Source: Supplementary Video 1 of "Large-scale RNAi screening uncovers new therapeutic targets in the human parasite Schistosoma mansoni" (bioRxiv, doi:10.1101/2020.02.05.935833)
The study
The authors feed no drug in the main screen but add double-stranded RNA (dsRNA) to cultured adult worms to knock down over 2,000 genes one at a time. Over 30 days they check the worms for attachment to the culture dish and for other visible defects, and label dividing cells with EdU near the end.

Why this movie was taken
It is the control for the screen. Adult worms received control dsRNA and were filmed on day 30. In the screen, dsRNA is given on days 0, 2, 9, 16 and 23, at 37°C in Basch's Medium 169. The view is a single greyscale transmitted-light panel with three worms in the first and last frames; no fluorescent marker is shown. The sex of these worms, frame interval, playback speed and scale are not stated, and no clock or scale bar is printed in the frames supplied.

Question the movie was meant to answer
What are the movement, posture and contact with the dish of control-treated adult worms at the end of the culture period?

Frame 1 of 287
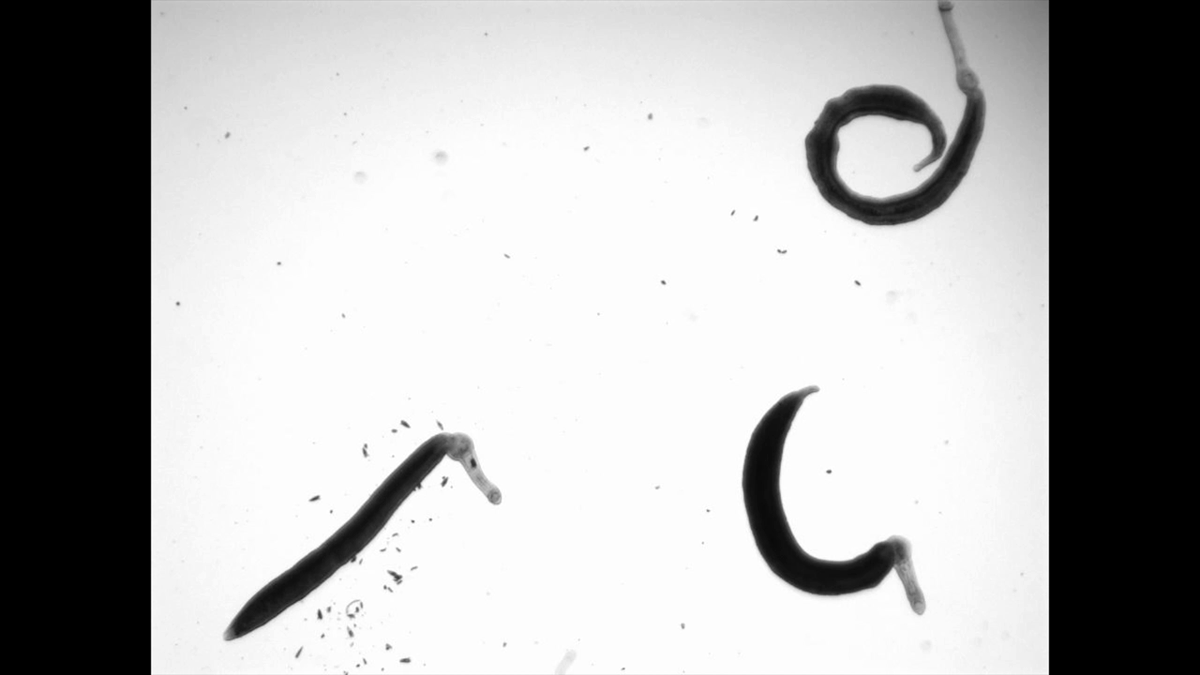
These are adult *Schistosoma mansoni*, flatworms that normally live in blood-filled mesenteric veins. Each has a slender, pale forebody with an oral sucker around the mouth at its tip, a ventral sucker where the forebody meets the trunk, and a thick trunk that blocks most of the light. The stout trunks suggest males, whose muscular flanks fold into the canal that holds a female, but sex is not stated. Circular, longitudinal and diagonal muscles beneath the syncytial tegument, driven by the nervous system, lengthen, shorten and bend the body, while the ventral sucker grips the vessel wall, or here the dish.

The control dsRNA tests whether 30 days of culture and repeated dosing leave that neuromuscular system and grip intact, setting the baseline for judging gene knockdowns.

At this moment all three worms look structurally intact, with smooth outlines and no obvious lesions. Their muscles hold different postures: one worm has a coiled trunk and a forebody stretched so far that its oral sucker lies beyond the field, one is nearly straight, and one is curved. In the latter two, the forebody bends sharply at the ventral sucker, as expected if that sucker is anchored, but one still frame cannot prove attachment or movement.

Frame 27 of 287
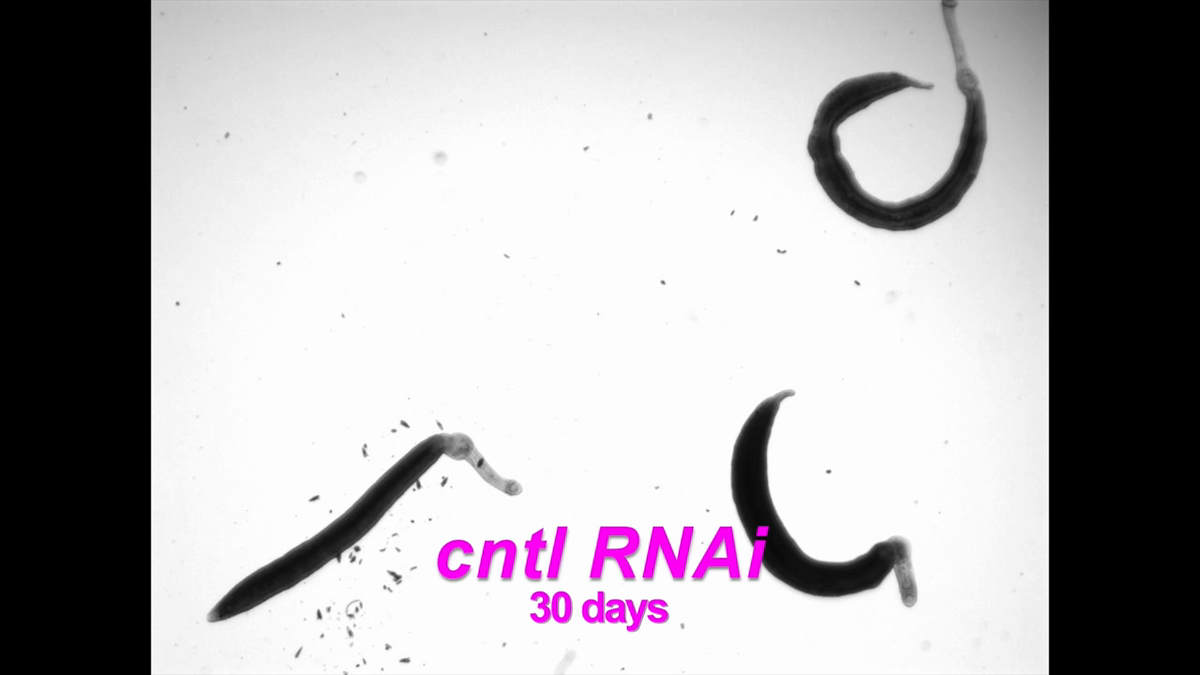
All three worms are alive and using their muscles, each pivoting around a ventral sucker that barely moves. The coiled worm relaxes its curl: its tail sweeps outward and its ring opens, probably as longitudinal muscle on the inner side relaxes, the outer side shortens, or both. The curved worm swings its tail outward more gently and then shortens its forebody, consistent with longitudinal contraction. The straight worm swings its forebody out, partly back and out again, as if probing, while its tail shifts sideways.

Loose particles stay put, so these movements are active, not drift in the medium. With both ends moving around a fixed point, the sharp forebody bends noted earlier are better explained by anchoring at the ventral sucker, although the grip itself is not visible. After 30 days of control dsRNA, the worms still drive the forebody and trunk separately, with no sign of paralysis or sustained spasm.

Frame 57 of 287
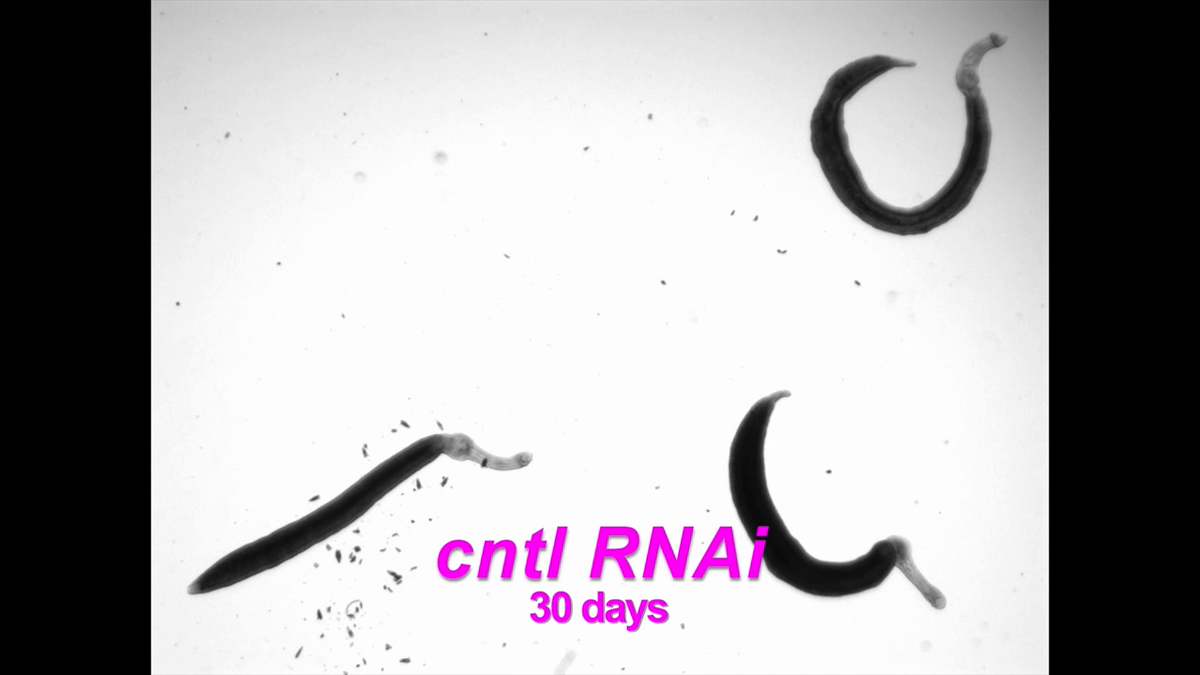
All three worms keep probing with the forebody while the ventral sucker stays almost fixed, which further supports anchorage to the dish. The coiled worm keeps its forebody stretched, with the oral sucker out of view, for most of the interval, then quickly shortens and bends it away from the tail, bringing the tip into the field. This probably reflects longitudinal muscles contracting, more strongly on one side. Its tail first swings back toward the head, narrowing the gap in the ring until about frame 37, then draws away and leaves the ring a little more open than before.

The curved worm does the reverse: its forebody swings outward, then becomes longer and thinner, undoing its earlier shortening. Circular muscles squeezing a nearly constant volume of tissue would explain this. Its trunk hardly moves, so the forebody can be driven separately.

The straight worm gradually sweeps its forebody outward and its tail sideways. A dark speck overlapping the forebody stays in place as the tissue passes, so it is probably a particle on the dish rather than gut contents. The worms' differing timing suggests each controls its own movements.

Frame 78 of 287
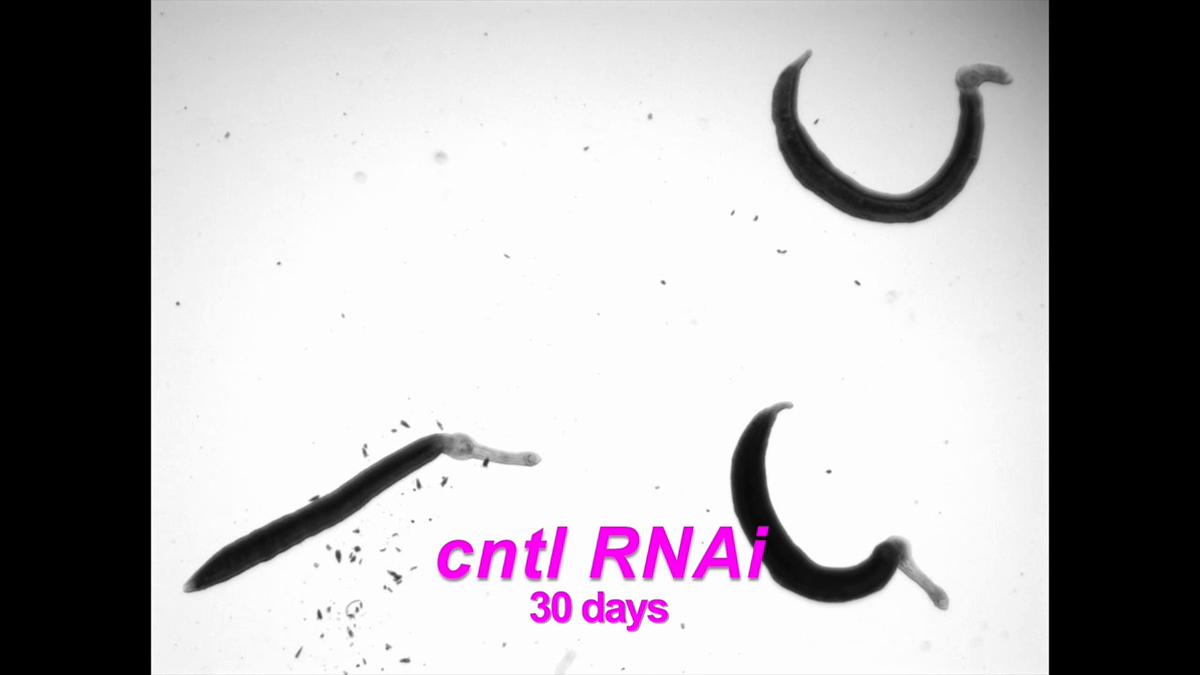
The coiled worm keeps unrolling while its ventral sucker holds its place. Its tail sweeps steadily away from the head end, and the near-closed ring becomes an open U, consistent with longitudinal muscle relaxing on the inner side, shortening on the outer side, or both. Meanwhile its forebody swings to nearly a right angle with the trunk and shortens. A particle first hidden by the trunk is exposed as the trunk passes over it and then stays put, so the trunk moves freely over the dish, and the ventral sucker remains the likely anchor.

The straight worm's forebody tip twice bends up and straightens again, ending slightly more extended. These quick reversals with little trunk movement fit probing by local muscle activity around the oral sucker. The forebody also slides partly off the dark speck, further evidence against gut contents.

The curved worm works at lower amplitude: its forebody stays long and sways inward and back twice through roughly 8 degrees, while its trunk shifts slightly. Anchored worms can therefore drop to small probing movements without stopping, so a weak movement phase alone does not mean paralysis.

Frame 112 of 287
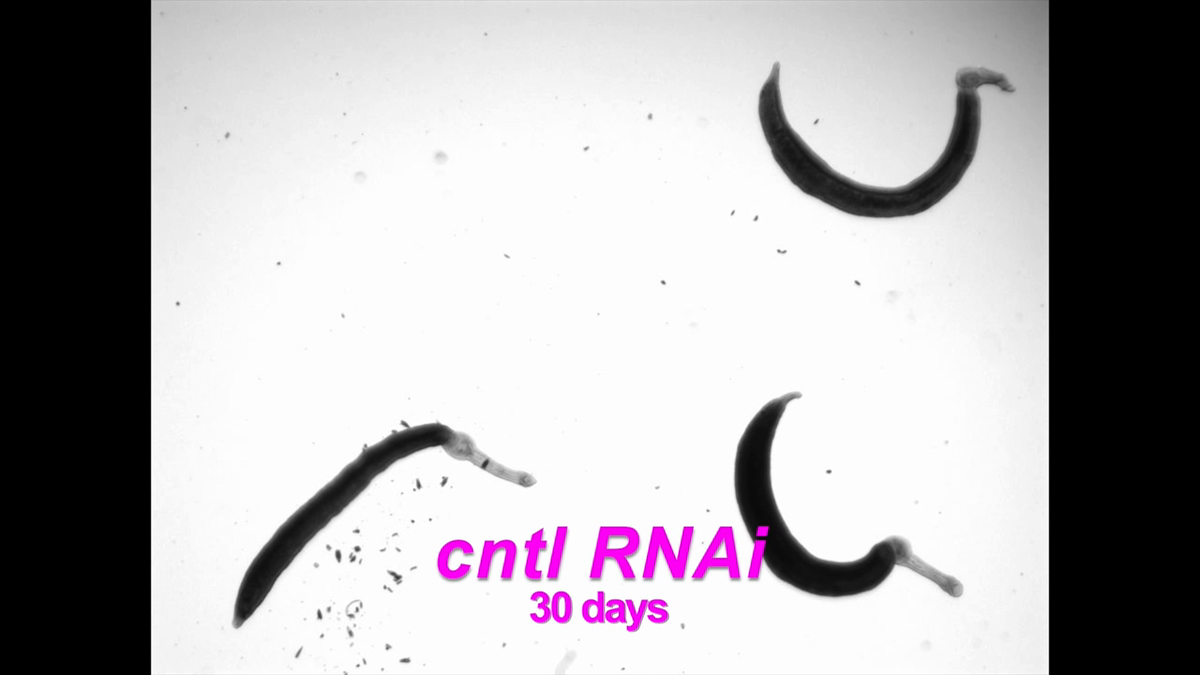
The straight worm now bends its whole body around the ventral sucker, which stays almost in place. At first its trunk barely moves. Then the tail sweeps inward at an increasing rate while the forebody turns toward the same side, and the front of the trunk bows outward over particles that do not move. The trunk curves without obvious shortening, so longitudinal muscles are probably contracting mainly along the inner side of the bend rather than all around. Head and trunk can therefore act together as well as separately. The speck under the forebody also stays put as the forebody moves back across it.

The curved worm enlarges its probing: its forebody dips inward briefly, then sweeps outward through about 30 degrees, lengthening before it shortens slightly, while its tail shifts a little. The coiled worm continues opening its trunk slowly and steadily, with its forebody still short and its tip bending down. Slow postural change and faster flexion both persist at day 30, with no sucker visibly losing its position.

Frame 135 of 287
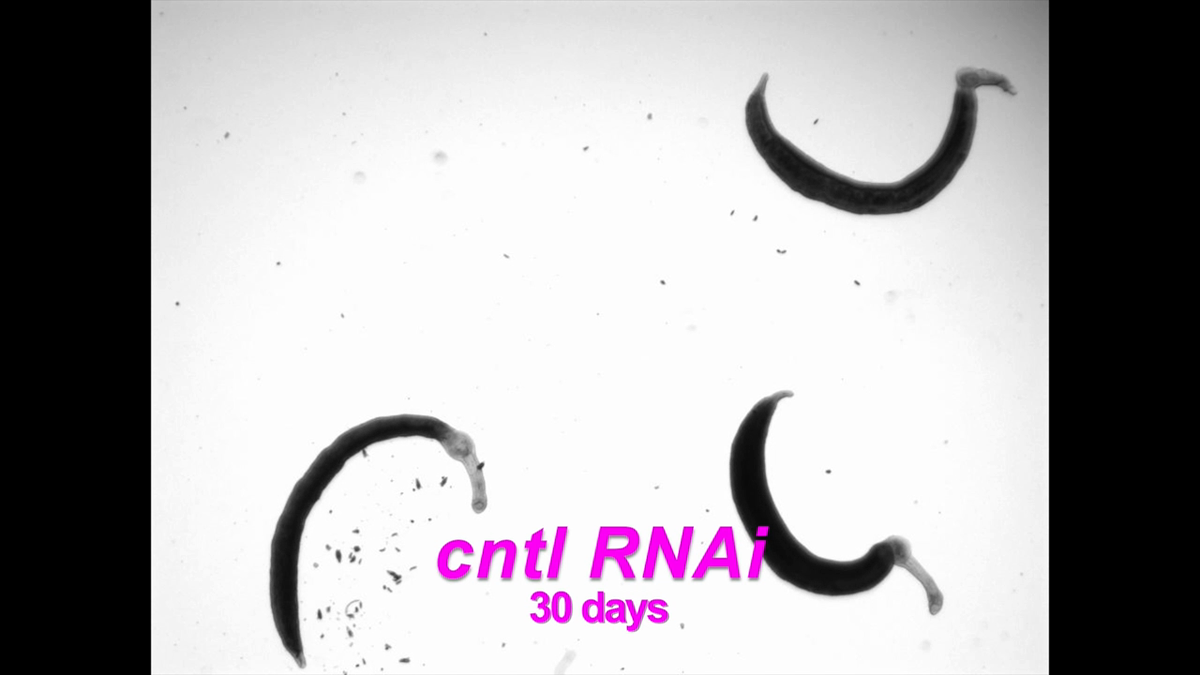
The straight worm deepens its bend into a hook, again pivoting around a nearly fixed ventral sucker. Its trunk curls steadily and also becomes about 17% longer and 14% narrower. One-sided longitudinal contraction alone would not do that, so circular muscles are probably squeezing the trunk while longitudinal tone on the inner side makes it bend. The tail is carried inward, and particles that lay along the outer edge of the trunk are covered as it passes over them, some reappearing on its inner side.

The forebody is on a different program: its tip first flicks outward, against the trunk's bend, then reverses and sweeps inward, fastest toward the end. It is now uncovering the stationary speck, settling that this is not gut contents.

The curved worm swings its forebody inward by about 20 degrees, wags it partly back and in again, and finally bends the tip inward, with little trunk movement. The coiled worm only opens its tail slightly further, its forebody quiet. Control worms thus still combine elongation, bending and independent head probing without visibly losing their anchorage.

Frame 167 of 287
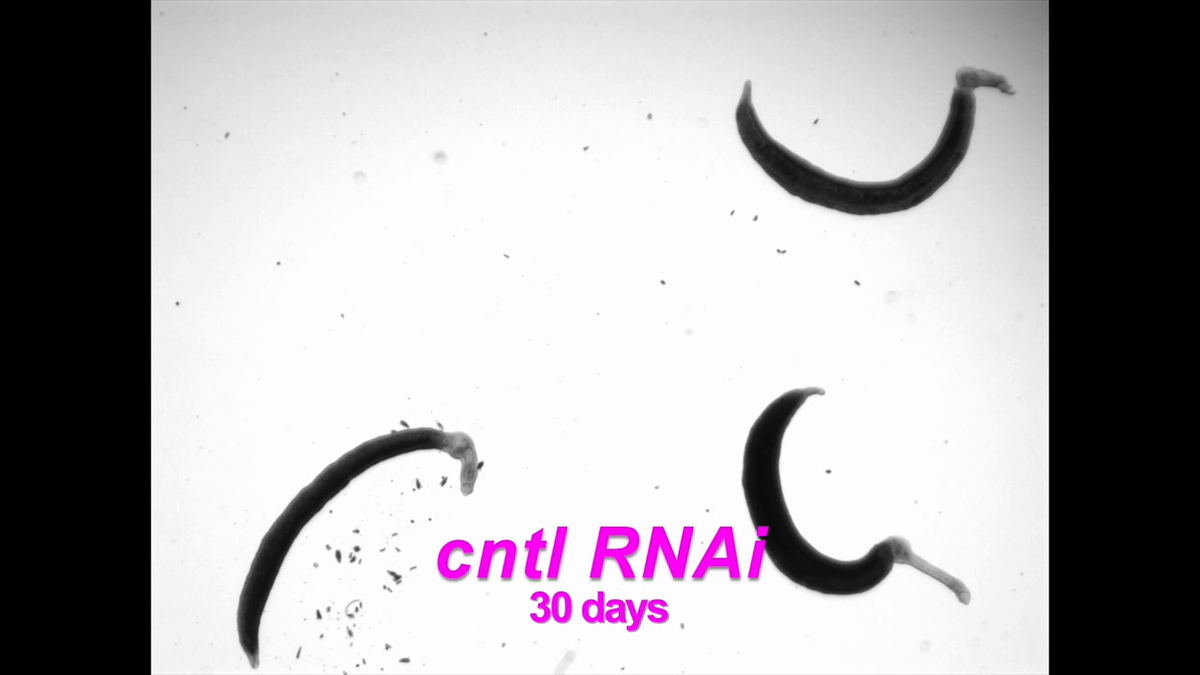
The straight worm reverses its hook, slowly at first and then faster, while its ventral sucker stays nearly fixed. Its tail sweeps outward and the front of the trunk flattens, covering particles on its inner side and exposing others along its outer edge. The trunk stays slim and changes length little, so longitudinal tone is probably easing along the inner side, rising along the outer side, or both. Deep bending was therefore a reversible posture, not a sustained contracture.

Its forebody first edges outward, then turns inward and becomes shorter and stouter, as expected from longitudinal contraction while the trunk uncurls.

The curved worm is quiet early, then swings its forebody outward and straightens it into a thinner probe. Its tail curls inward late, tightening the trunk as the straight worm opens its own. These opposite movements again point to independent control. The coiled worm opens its tail a little more, with a still forebody.

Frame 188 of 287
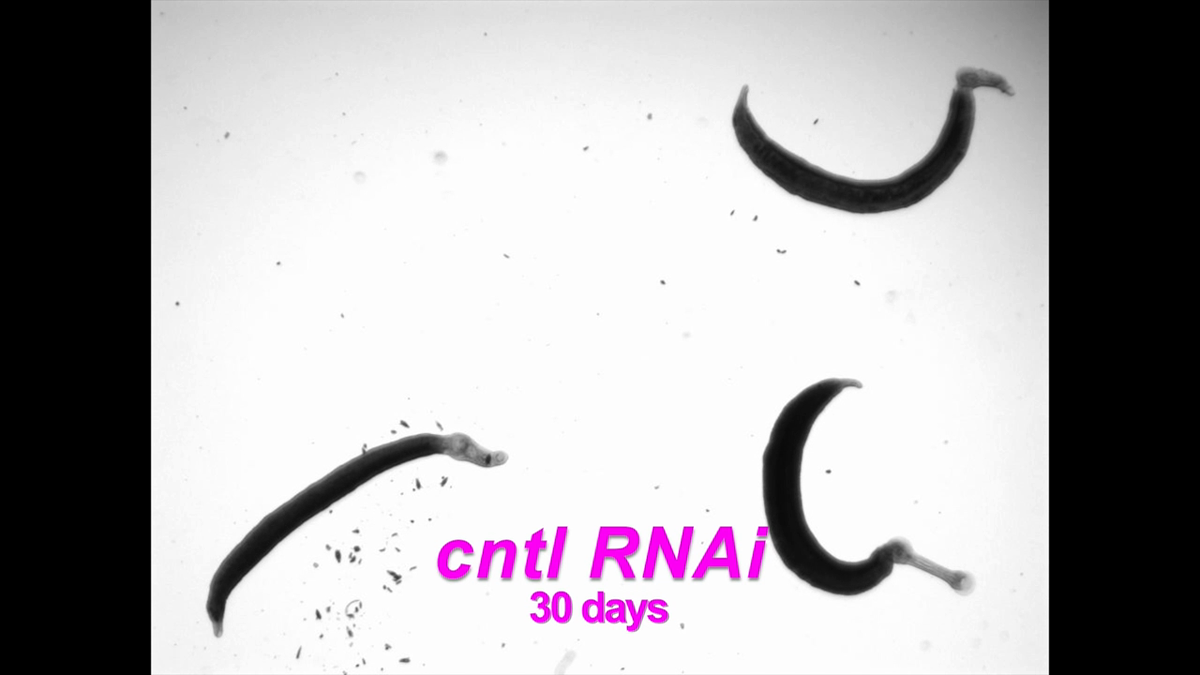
The curved worm now appears to spread its oral sucker against the dish. The forebody tip swings outward a little and flares into a broad, pale disc, then stays nearly in place while the trunk keeps moving. This fits the sucker's rim muscles flattening it onto the surface, giving a second contact beyond the ventral sucker. A disc merely turned to face the camera could look similar. In other work, schistosomes crawl by alternating the two suckers, but this worm has not yet stepped. Its tail and mid-trunk move steadily toward the head side, probably through inner-side longitudinal contraction, while the forebody stays thin and taut.

The straight worm keeps unbending, its tail sweeping outward steadily while its trunk becomes about 5% shorter and slightly wider, as if longitudinal muscle were beginning to undo the earlier elongation. Its forebody holds its inward bend at first, then quickly swings outward over the fixed speck, nearly aligning with the trunk. The ventral sucker barely moves.

The coiled worm opens its tail slightly, and its forebody stays still.

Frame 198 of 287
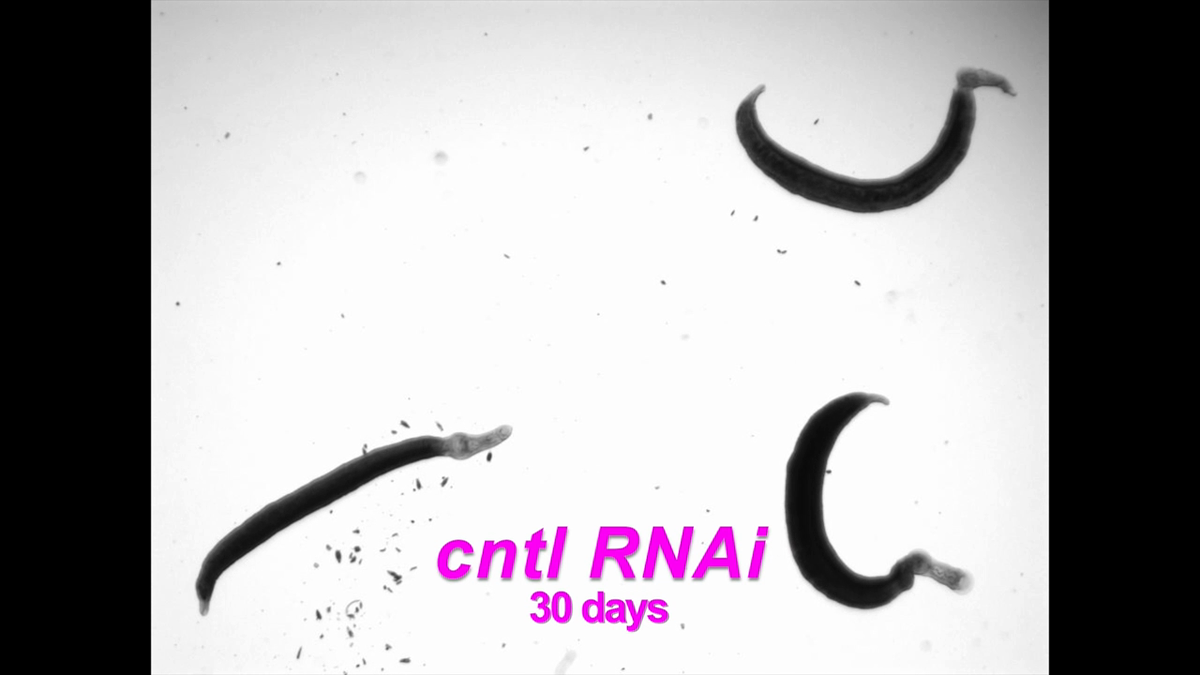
The curved worm now takes a step, pulling its body toward its oral sucker. The flared forebody tip stays in place while the forebody becomes shorter and stouter, and the ventral sucker, nearly fixed at first, slides toward the tip at an increasing rate. The trunk and tail travel with it, bringing the inner trunk edge up to a stationary particle. Longitudinal muscles in the forebody are probably contracting against an attached oral sucker while the ventral sucker loosens its grip. This strongly supports real oral contact over a disc merely turned toward the camera. The half-cycle matches two-sucker crawling, although re-gripping by the ventral sucker is not yet shown.

The straight worm still pivots around its ventral sucker: its forebody swings outward quickly, then slows and clears the fixed speck, while its tail keeps sweeping outward. The coiled worm reverses its long opening as its tail tip hooks inward, with its forebody and ventral sucker still.

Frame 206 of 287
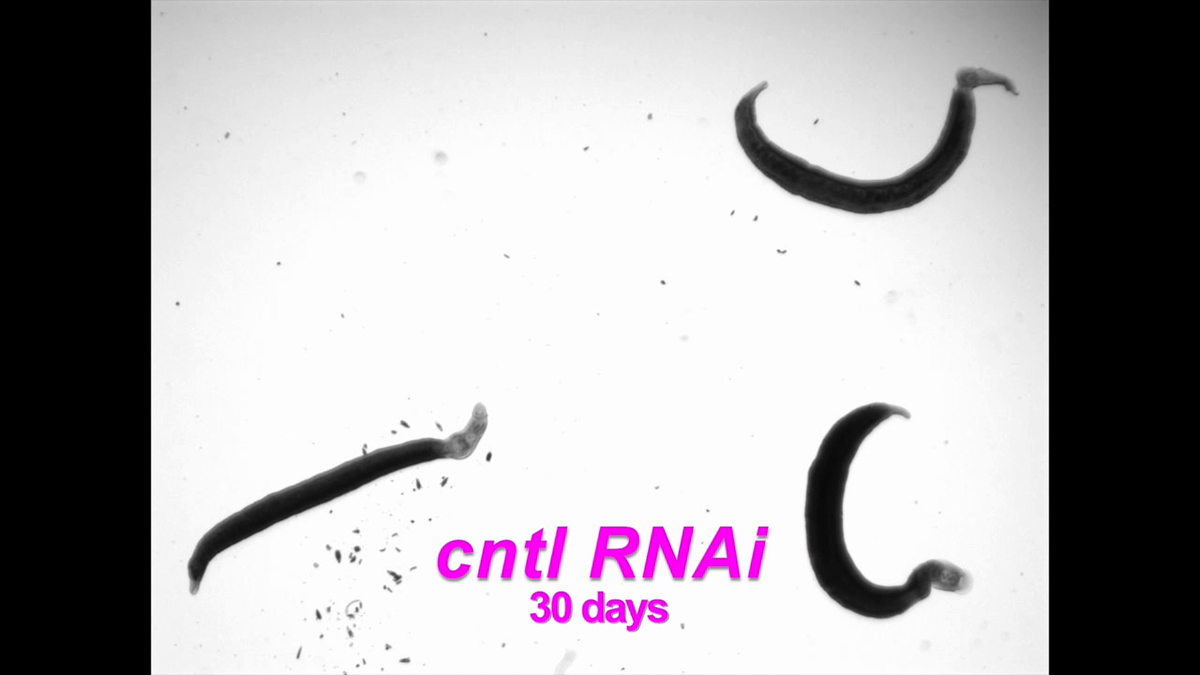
The curved worm is nearing the end of its pulling half-step. Its oral sucker keeps its grip, with the pale, flared tip in the same place, while the ventral sucker, trunk and tail slide toward it, quickly at first and then more slowly. The forebody becomes shorter and stouter, and the trunk covers the stationary particle it had just reached. Longitudinal muscles in the forebody are probably nearing the end of their shortening; the slowdown could also mean the ventral sucker is starting to grip again, but it has not clearly stopped, so re-attachment remains unproven.

The straight worm's forebody swings steadily past the line of its trunk and bends toward the side opposite its former hook, probably as longitudinal muscle on that side shortens. Its tail sweeps the same way, leaving the trunk almost straight, while its ventral sucker barely moves.

The coiled worm is nearly still, so its inward tail hook has neither deepened nor clearly relaxed.

